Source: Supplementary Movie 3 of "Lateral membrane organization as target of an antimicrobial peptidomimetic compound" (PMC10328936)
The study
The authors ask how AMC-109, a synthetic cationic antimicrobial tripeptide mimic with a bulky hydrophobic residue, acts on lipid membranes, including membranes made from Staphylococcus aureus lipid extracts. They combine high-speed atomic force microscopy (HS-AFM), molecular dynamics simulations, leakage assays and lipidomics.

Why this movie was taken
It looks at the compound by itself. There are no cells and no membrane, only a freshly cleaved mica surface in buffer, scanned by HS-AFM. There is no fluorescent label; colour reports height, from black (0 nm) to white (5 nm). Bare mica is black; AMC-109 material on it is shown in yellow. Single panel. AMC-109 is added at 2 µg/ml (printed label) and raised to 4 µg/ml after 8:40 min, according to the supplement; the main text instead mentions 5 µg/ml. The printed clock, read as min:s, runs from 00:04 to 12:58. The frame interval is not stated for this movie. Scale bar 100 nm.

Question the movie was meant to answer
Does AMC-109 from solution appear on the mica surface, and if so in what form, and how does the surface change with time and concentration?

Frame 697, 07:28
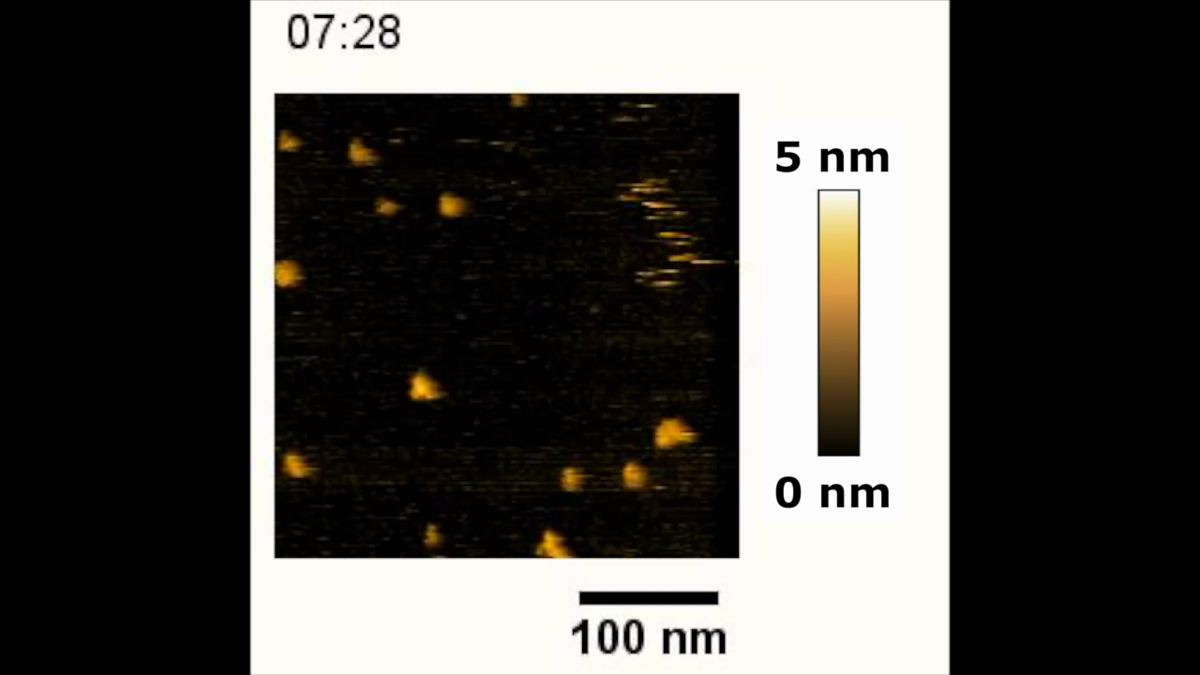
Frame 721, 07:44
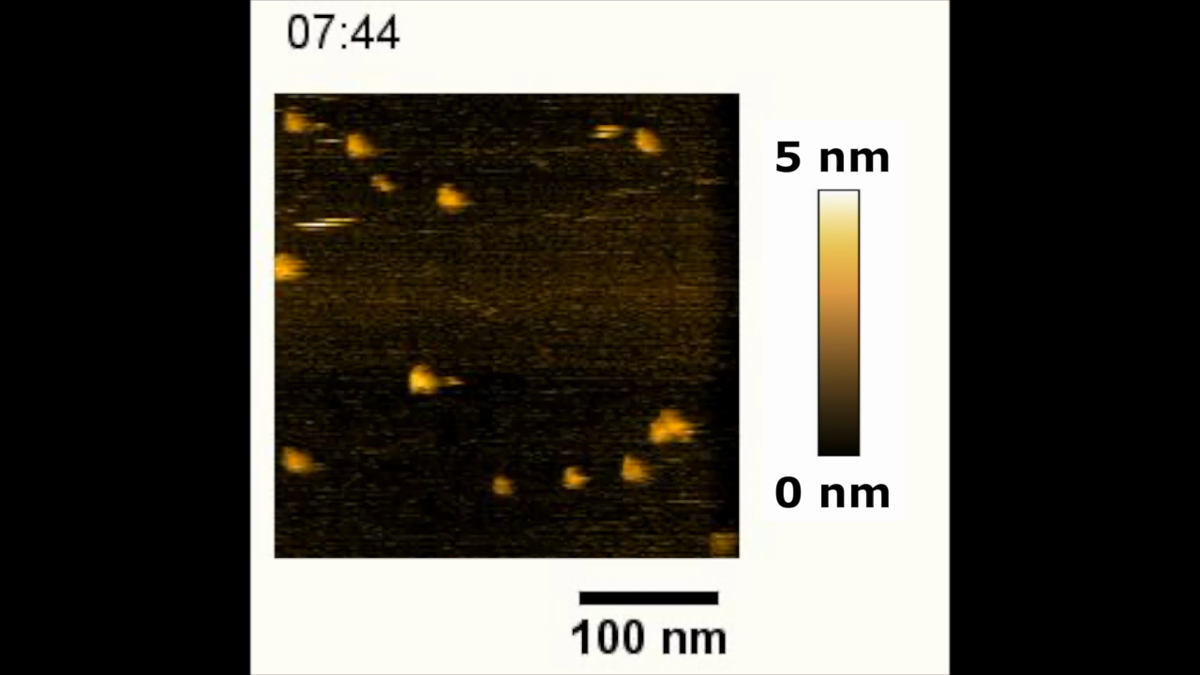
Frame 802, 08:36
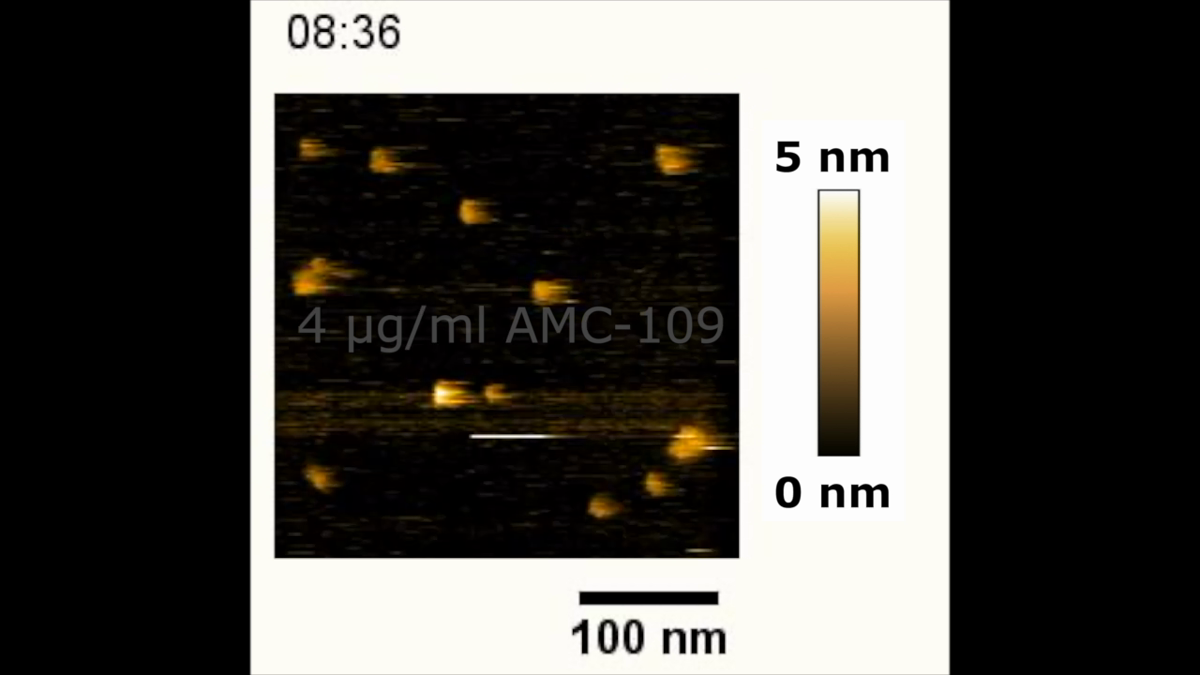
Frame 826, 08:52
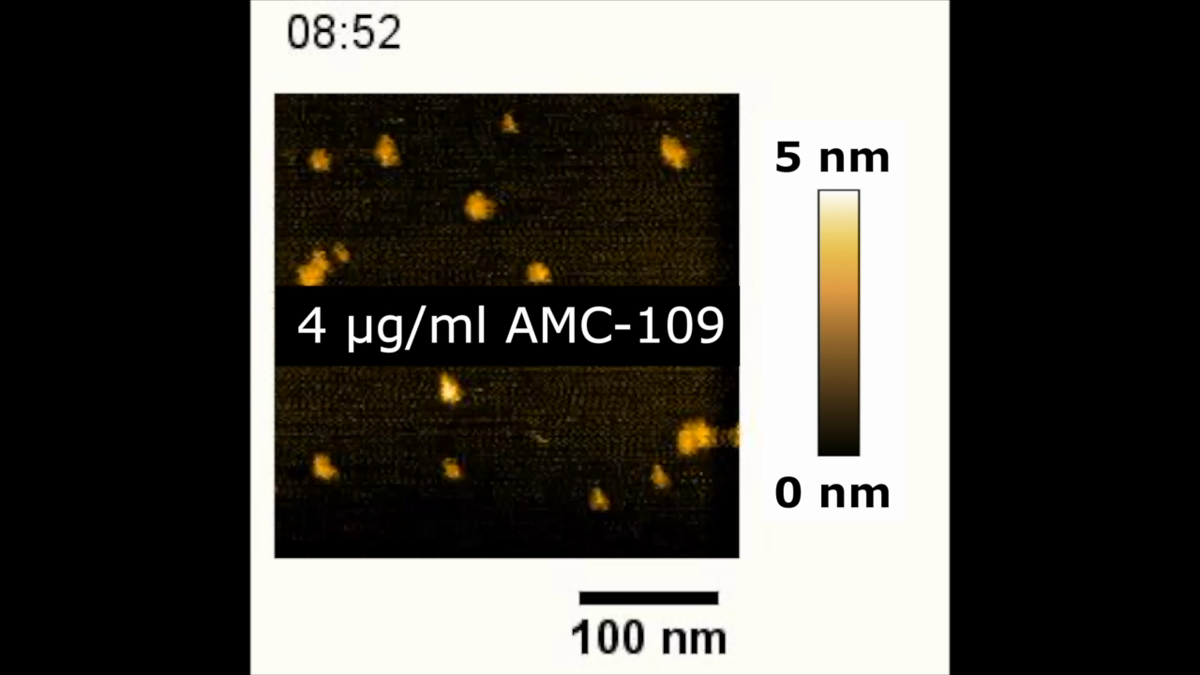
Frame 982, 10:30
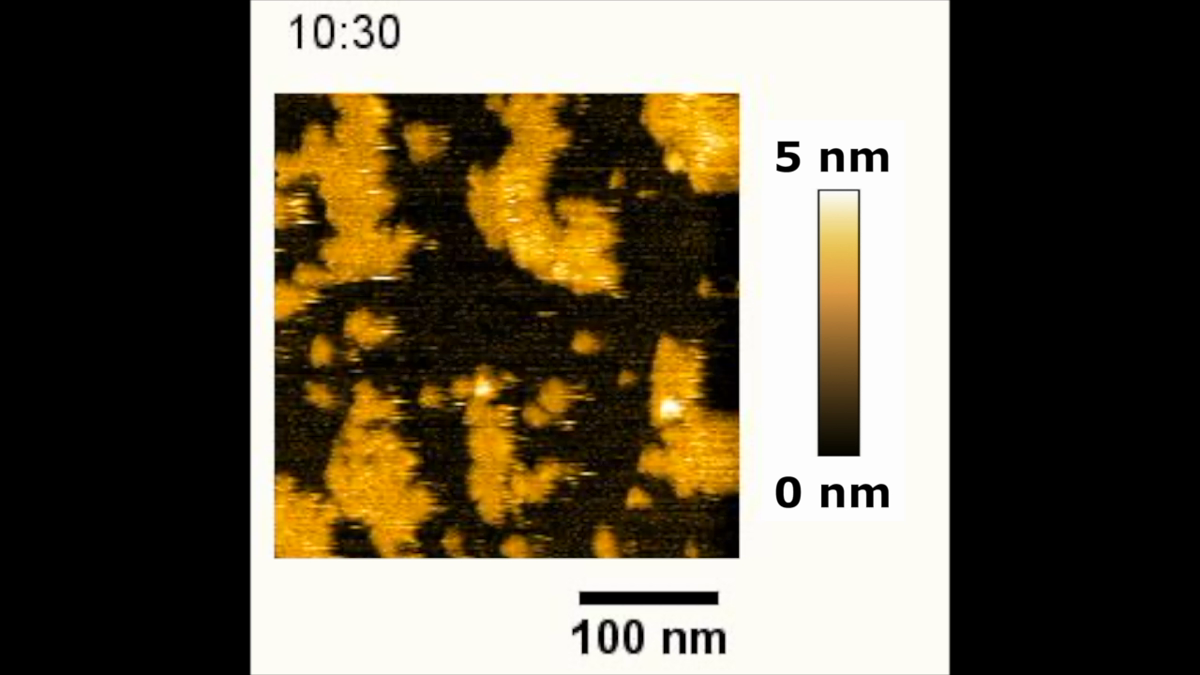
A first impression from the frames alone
A nominal doubling of dose switches assemblies from near-balance to rapid lateral growth. Seen: about a dozen sites covering 2-3% of the mica change little until the label. Several are visibly expanding within half a minute of it, and coverage passes one third by 10:30. Established: self-association and surface aggregation of amphiphiles can show threshold concentrations. Inference: the increase may cross a critical surface-aggregation concentration, so that edge addition outpaces loss. The movie has one dose step, no constant-dose control, and conflicting final doses (4 or 5 µg/ml), so delayed mixing or a locally higher concentration is also possible.

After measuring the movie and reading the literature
Dose step starts island spreading; "doubling" is doubtful
In one movie, small slow-growing clumps of an antimicrobial compound on mica start spreading sideways roughly 13 to 20 times faster once more compound is added, but the paper's own supplementary figure labels that addition as an eightfold rise (5 to 40 µg/ml), not the doubling (2 to 4) printed on the movie.

AMC-109 is a small cationic amphiphile that settles on bare mica as globular aggregates. Two things cannot be tested here: whether the second addition causes the change (no sham, one movie, one step), and whether a threshold exists (no graded doses).

For 8.6 minutes aggregates collect slowly. Coverage creeps from about 1% to 4% and is flat within error in the last minute. The image is then lost for about ten seconds (frames 805-820). When it returns, the same sites are present at the same coverage, 3.9%. Within half a minute several are clearly wider; by 10:30 almost half the field is covered. The first reader's observation is real, though 'near-balance' is too strong: 10 of 11 sites tracked earlier were already growing slowly.

What changes is mostly spreading. Before the step 0 of 11 tracked sites advanced faster than 0.05 nm/s; after it 11 of 15 did and 4 stalled. Seven of those 15 touch an edge of the field or label; of the other 8, 5 grew. With drift removed, net edge advance rises from about 0.01 to 0.20 nm/s. New lasting sites appear perhaps twice as often, from small counts (11 and 5) with overlapping ranges, and supply about 3% of the early gain. A cruder tracking count gave a larger rise. Whether monomers or micelles join the edges cannot be seen.

The interpretation's premise is doubtful. Supplementary Fig. S6 shows panels from this same recording, matched by eye, labelled 5 then 40 µg/ml. The main text and Fig. 3d also give 5 for the first phase. Fig. S7 states that no carpet formed in HS-AFM at or below 5 µg/ml. Movie 2, printed with the same 2 to 4 step, keeps its visible mica black for nearly four minutes, though its lipid could take up compound. Only the movie's label and description say 2 to 4. An eightfold rise is the likelier history.

A threshold is not excluded, but evidence runs against it too: slow growth before the step, a pre-step upper limit close to proportional, and a carpet at 2 µg/ml in conventional AFM, which the authors put down to longer time and higher force. Hand addition of concentrate may overshoot locally.

The source paper reports the step, the carpet and the falling height. I found no coverage or edge kinetics there and no mention of the label conflict. Those two are what is left; graded fixed doses and a buffer-only injection would settle the rest.

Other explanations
1. True 2 to 4 µg/ml doubling crossing a narrow critical concentration: 10%. For: movie label and description. Against: S6, S7, Fig. 3d, main text, bare mica in Movie 2 (where lipid may take up compound).
2. Steep but smooth dose response, no threshold: 45%. For: slow positive growth before the step (10 of 11 sites); carpet at 2 µg/ml in conventional AFM, put down by the authors to longer time and higher force (Fig. S7), and lighter mica background at 3 µg/ml in Fig. S3 (caption read). Against: best-estimate rise exceeds 8-fold.
3. Delayed mixing or local high dose (5 µl concentrate into 40-80 µl): contributes, 30%. For: acceleration over about a minute (12 then 37 %/min). Against as sole cause: spreading runs on to full coverage.
4. Injection disturbance or tip approach alone: 5%. Same sites and coverage before and after the break; no sham exists.
5. Time-dependent takeoff at constant dose: 5%. Flat in the last minute before.
6. Display or flattening artefact: under 2%. Bare mica stays black between islands.
7. Arrival of micelles as separate particles: 3% of the gain in the first 70 s. Micelles joining island edges cannot be seen and is not excluded.
Numbers 2, 3 and the threshold reading can hold together, so these do not sum to 100.

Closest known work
Nearest, opened: PMC10328936 (source). Same recording: shows the dose step and carpet, plots height, credits attachment of more micelles. Left as new: the coverage and edge-rate measurements, and the label conflict.
PMC12235613 (opened passages): a cationic lipooligourea changes behaviour between 1, 5 and 10 µM on lipid bilayers; same idea of dose-dependent modes, but on membranes and without imaged islands.
PMC12424166 (abstract only): stepwise adsorption of a zwitterionic surfactant on minerals with a change at the critical micelle concentration; same class of threshold, no imaging.
PMC7867202 (abstract only): film growth on mica by AFM, but polymerising polydopamine.
Searches for AMC-109/LTX-109 micelle concentration and HS-AFM of surfactants on mica gave nothing closer; the index is open-access only.

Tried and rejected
Raw coverage includes false spikes from background-raised frames and the white break; removed with a running-median test. First height decoding used wrong scan bounds and was discarded. Simple track linking gave a rise in lasting new tracks from 3.8 to 22 per min, which speaks against the small change in new sites; set aside because drift, merging, fragmenting and track restarts after the break inflate it, and replaced by the drift-aligned, distance-gated count, which itself rests on 5 sites after the step. Movie 2's whole-field bare fraction falls from 0.45 to 0.03; read as membrane expansion and view shift, so mica brightness and enlarged views were used. A few late Movie 2 samples are brighter, at scattered times. One drift script failed. The early doubling time of about 25 s is a description, not proof of autocatalysis.

